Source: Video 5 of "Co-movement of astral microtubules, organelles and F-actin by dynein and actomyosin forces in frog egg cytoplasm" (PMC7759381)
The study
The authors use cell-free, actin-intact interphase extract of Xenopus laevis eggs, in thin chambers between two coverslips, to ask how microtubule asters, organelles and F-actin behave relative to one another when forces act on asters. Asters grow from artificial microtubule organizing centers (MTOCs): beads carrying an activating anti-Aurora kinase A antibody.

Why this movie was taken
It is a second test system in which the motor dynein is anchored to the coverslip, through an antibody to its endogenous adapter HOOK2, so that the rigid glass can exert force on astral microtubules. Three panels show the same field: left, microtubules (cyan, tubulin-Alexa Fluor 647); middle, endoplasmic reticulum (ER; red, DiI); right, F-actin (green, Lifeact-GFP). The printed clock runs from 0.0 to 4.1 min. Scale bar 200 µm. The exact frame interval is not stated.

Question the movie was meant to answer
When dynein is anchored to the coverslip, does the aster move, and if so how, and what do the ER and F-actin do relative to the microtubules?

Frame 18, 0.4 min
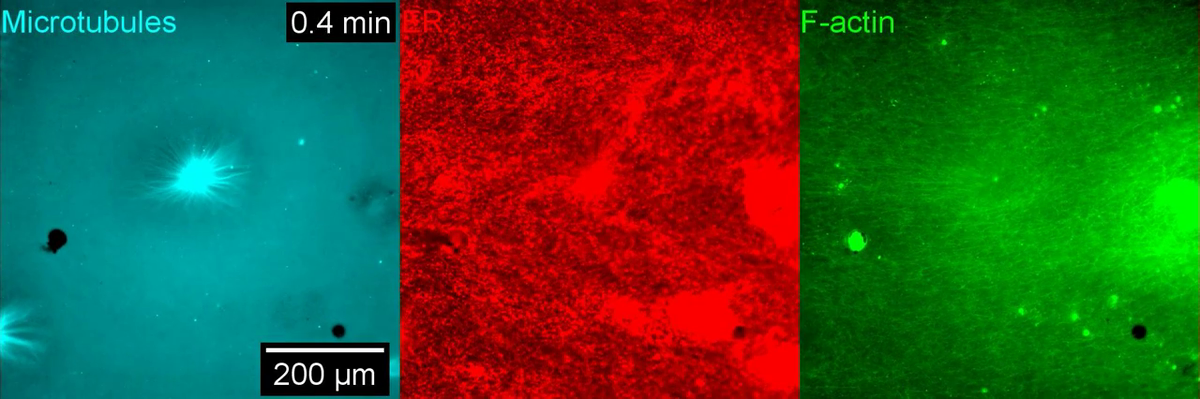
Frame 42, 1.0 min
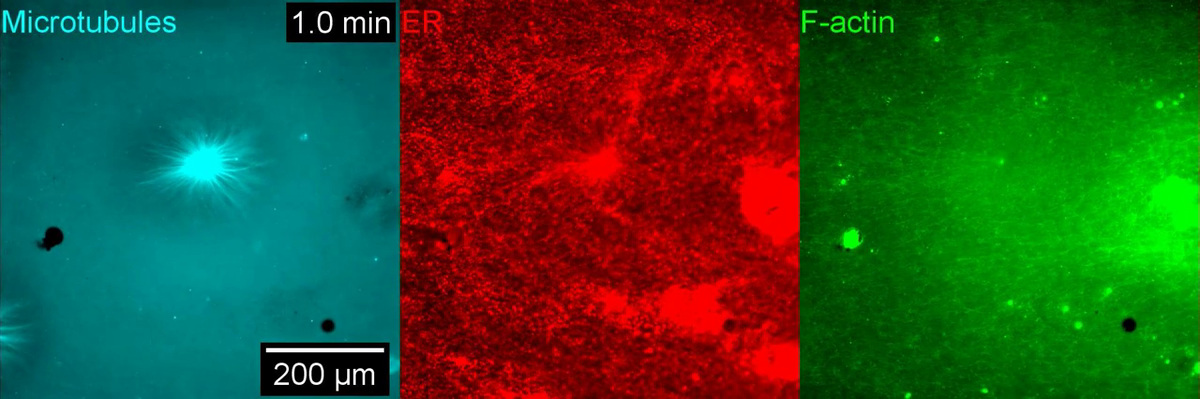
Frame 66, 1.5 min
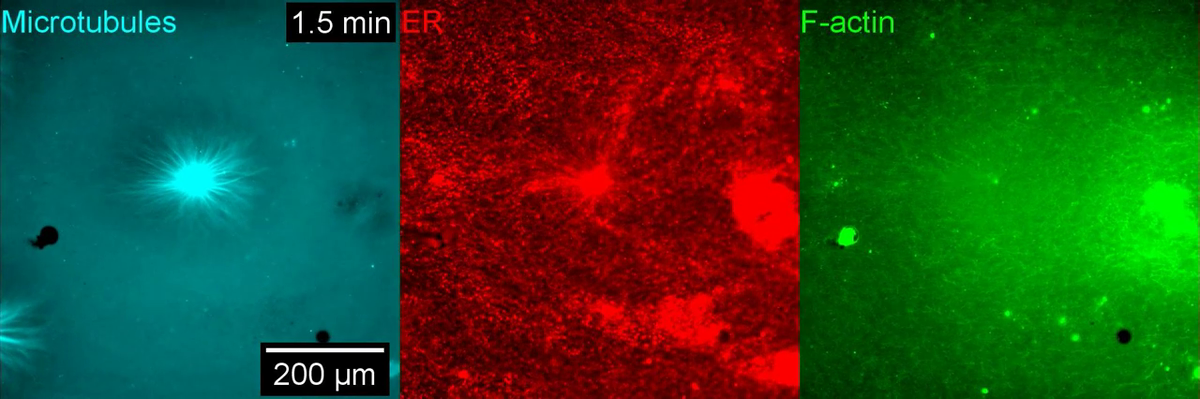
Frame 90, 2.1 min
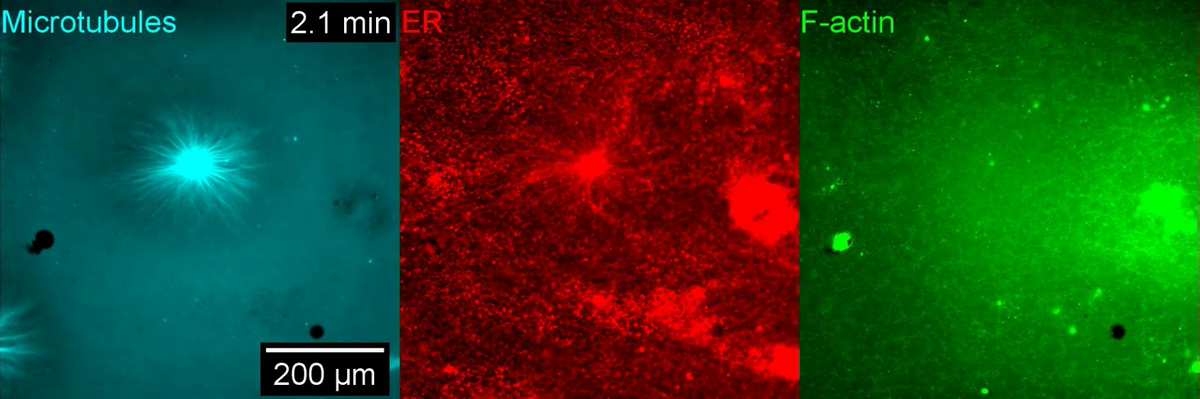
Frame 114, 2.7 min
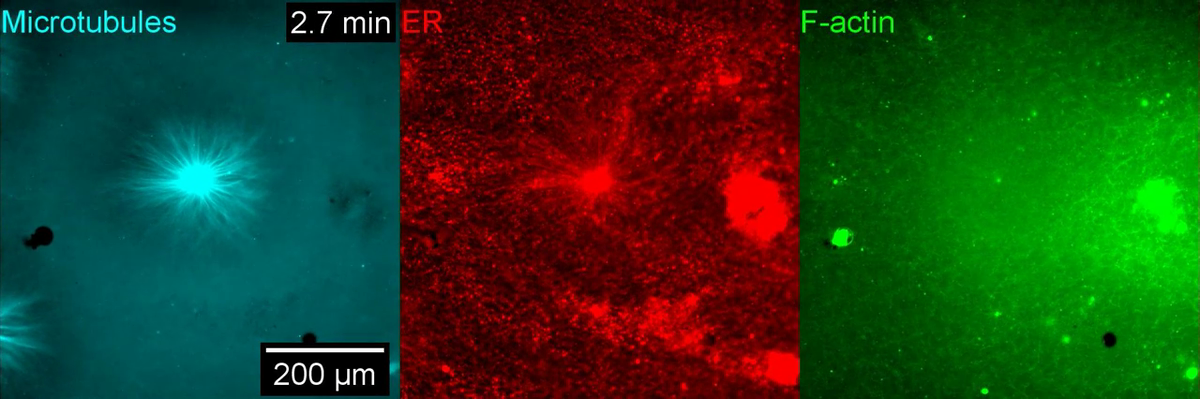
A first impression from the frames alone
The oscillation period barely changes while the aster roughly doubles in width. Frames: sideways turning points toward the second aster's side fall near frames 16, 66, 114 and 163, about 1.15 min apart, while the aster widens from about 160 to 310 µm. Inference: if drag or the time for rays to grow back set the rhythm, the period should lengthen with size. A constant period points to motor binding and unbinding kinetics on the glass, to motor number rising in step with drag, or to a rhythm imposed from outside the aster. The strokes are already large in the first half minute, so the rhythm does not need a large aster.

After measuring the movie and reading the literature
Aster's circling period stays constant as it grows
One star of microtubules pulled by motors on glass circles about once every 70 seconds, and this rhythm does not slow while the star's radius grows about 1.7-1.9-fold; why is untested.

What is missing comes first: only one aster is followed while it grows, nothing that could set the rhythm is varied, and no movie on this glass lacks anchored dynein. The cause is untested.

The observation holds for 1 of 1 growing asters. The file contains 60 distinct images 4.2 s apart. The MTOC travels in a loop of 11-16 µm radius at about 1-1.2 µm/s and turns 3.66 times in 4.1 min, while aster radius grows 1.7- to 1.9-fold. A power-law fit of period on radius gives an exponent of -0.14 to -0.25, more negative without the first images; 0.5 and 1 fit clearly worse, and synthetic orbits show a lengthening would have been found. Thus the rhythm does not slow; it may quicken slightly.

Other movies support a similar period but cannot test growth. Video 6 circles about every 1.15 min, but its two asters and the surrounding cytoplasm move as one sheet, so it counts once and whole-sample motion cannot be excluded by pixels. Video 7 shows part of one turn, at about 77 s per revolution. One of three replicates in Fig. 5 supplement 1 looks slower by eye, so the period is not universal.

A final check overturned my own first explanation. I had proposed constant speed around an orbit of fixed size. In Video 6 speed and orbit are about half those of Video 5, and both increase during the movie, yet the period is similar. That points to a time constant rather than a distance, though from two preparations only.

The reader's inference is therefore partly supported. Whole-aster drag as the clock is disfavoured unless motor number rises with it. Microtubule regrowth is not disfavoured, because large interphase asters are built of short microtubules whose dynamics do not depend on aster radius. Motor kinetics and microtubule turnover stay equal candidates. An outside rhythm is unlikely in Video 5, where motion fades towards the right edge and the second aster moves nearly opposite; the authors also report block by a dynein inhibitor.

The paper plots this very trajectory and speed (Fig. 4B-D) and defers the instability to later work. It does not, in the parts checked, set period against aster size. Spindle-oscillation models with kinetics-set periods exist, so this is a new setting for a known kind. Decisive test: period against radius in many isolated asters, varying HOOK2 density, ATP and microtubule turnover separately.

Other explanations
(1) Local microtubule turnover (about 30%). The reader dismissed regrowth because it should lengthen with size. That does not follow: large asters in this extract are made of short microtubules (mean 16 ± 2 µm), growth 30 µm/min, catastrophe 3.3 per min, rescue 2.0 per min (PMC5207775), none set by aster radius. Not separable here. Against a length-based version: Video 6 orbits are 4-8 µm, not near 16 µm.
(2) Motor number and drag rise together with area (about 40% as a contributing reason). For: Video 5 speed stays near 1 µm/s during growth. Drag and motor number not measured.
(3) Rhythm imposed from outside (stage, sample). Video 5 about 7%: ER x amplitude falls from ~2.3 px/image near the aster to 0.4-0.6 at the right edge, and the second aster moves nearly opposite (x phase +0.19/+0.24 turn versus -0.26; y +0.40/+0.43 versus 0.00; R² 0.48-0.58). The text reports block by p150-CC1; no movie of it. Video 6 about 15%: 10 of 12 or more DIC tiles share amplitude and phase across the field; differential motion of the two asters is 1.1-1.4 µm rms against 3.9-4.7 µm common, so pixels cannot exclude whole-sample motion there.
(4) Entrainment between neighbours (about 15%): opposite phase in Video 5, in phase in Video 6; does not explain the value of the period.
(5) Weak lengthening hidden by a short record: exponents ≥0.5 excluded for this aster.

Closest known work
Nearest: PMC7759381 (source, opened): plots this orbit and speed. Left as new: the comparison of period with aster growth (one aster), and that Video 6 keeps a similar period at about half the speed and orbit size.
PMC11297845 (opened at passages): spindle oscillation model with binding kinetics, stiffness and drag setting the period. Same: collective motor oscillation. Differs: confined spindle with a restoring force.
PMC5207775 (opened at passages): growth of interphase extract asters; supplies microtubule dynamics; the passages read contain no circling.
PMC7511230 (opened for keywords): stoichiometric cortical pulling in nematode spindles; passages found say nothing on period.
PMC10627822 (opened for keywords): aster spacing in C. elegans; no matching passage beyond references.
PMC7616086 (abstract only): swirling instability of microtubules in flow; other geometry.
Ten searches found no follow-up on circling on HOOK2 glass; that is a limited search.

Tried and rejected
My earlier explanation, fixed speed times fixed orbit radius, is rejected by Video 6. The match of 16 µm microtubules to a 13 µm orbit is dropped for the same reason. My earlier statement that Video 6 asters are larger is narrowed: texture shows no clear edge out to ~178 µm and the two asters adjoin, so radius is unmeasured.
Duplicate frames: real, 3-fold hold; only distinct images used. Saturated core biasing the MT track: independent ER track agrees. First texture radius started inside the saturated core; redone. Bleaching (background 191 to 55) inflating size: background-normalised texture still grows 1.7-fold. Start-up transient: dropping 10 images makes the exponent more negative. Drift: bubble moves left about 20 px; drift terms fitted. Two PIV scripts crashed and were rewritten. Chirp fits suggest periods falling 1.30 to 1.13 min in Video 5 and about 1.3 to 1.1 min in Video 6; weakly determined, but they speak against strict constancy.

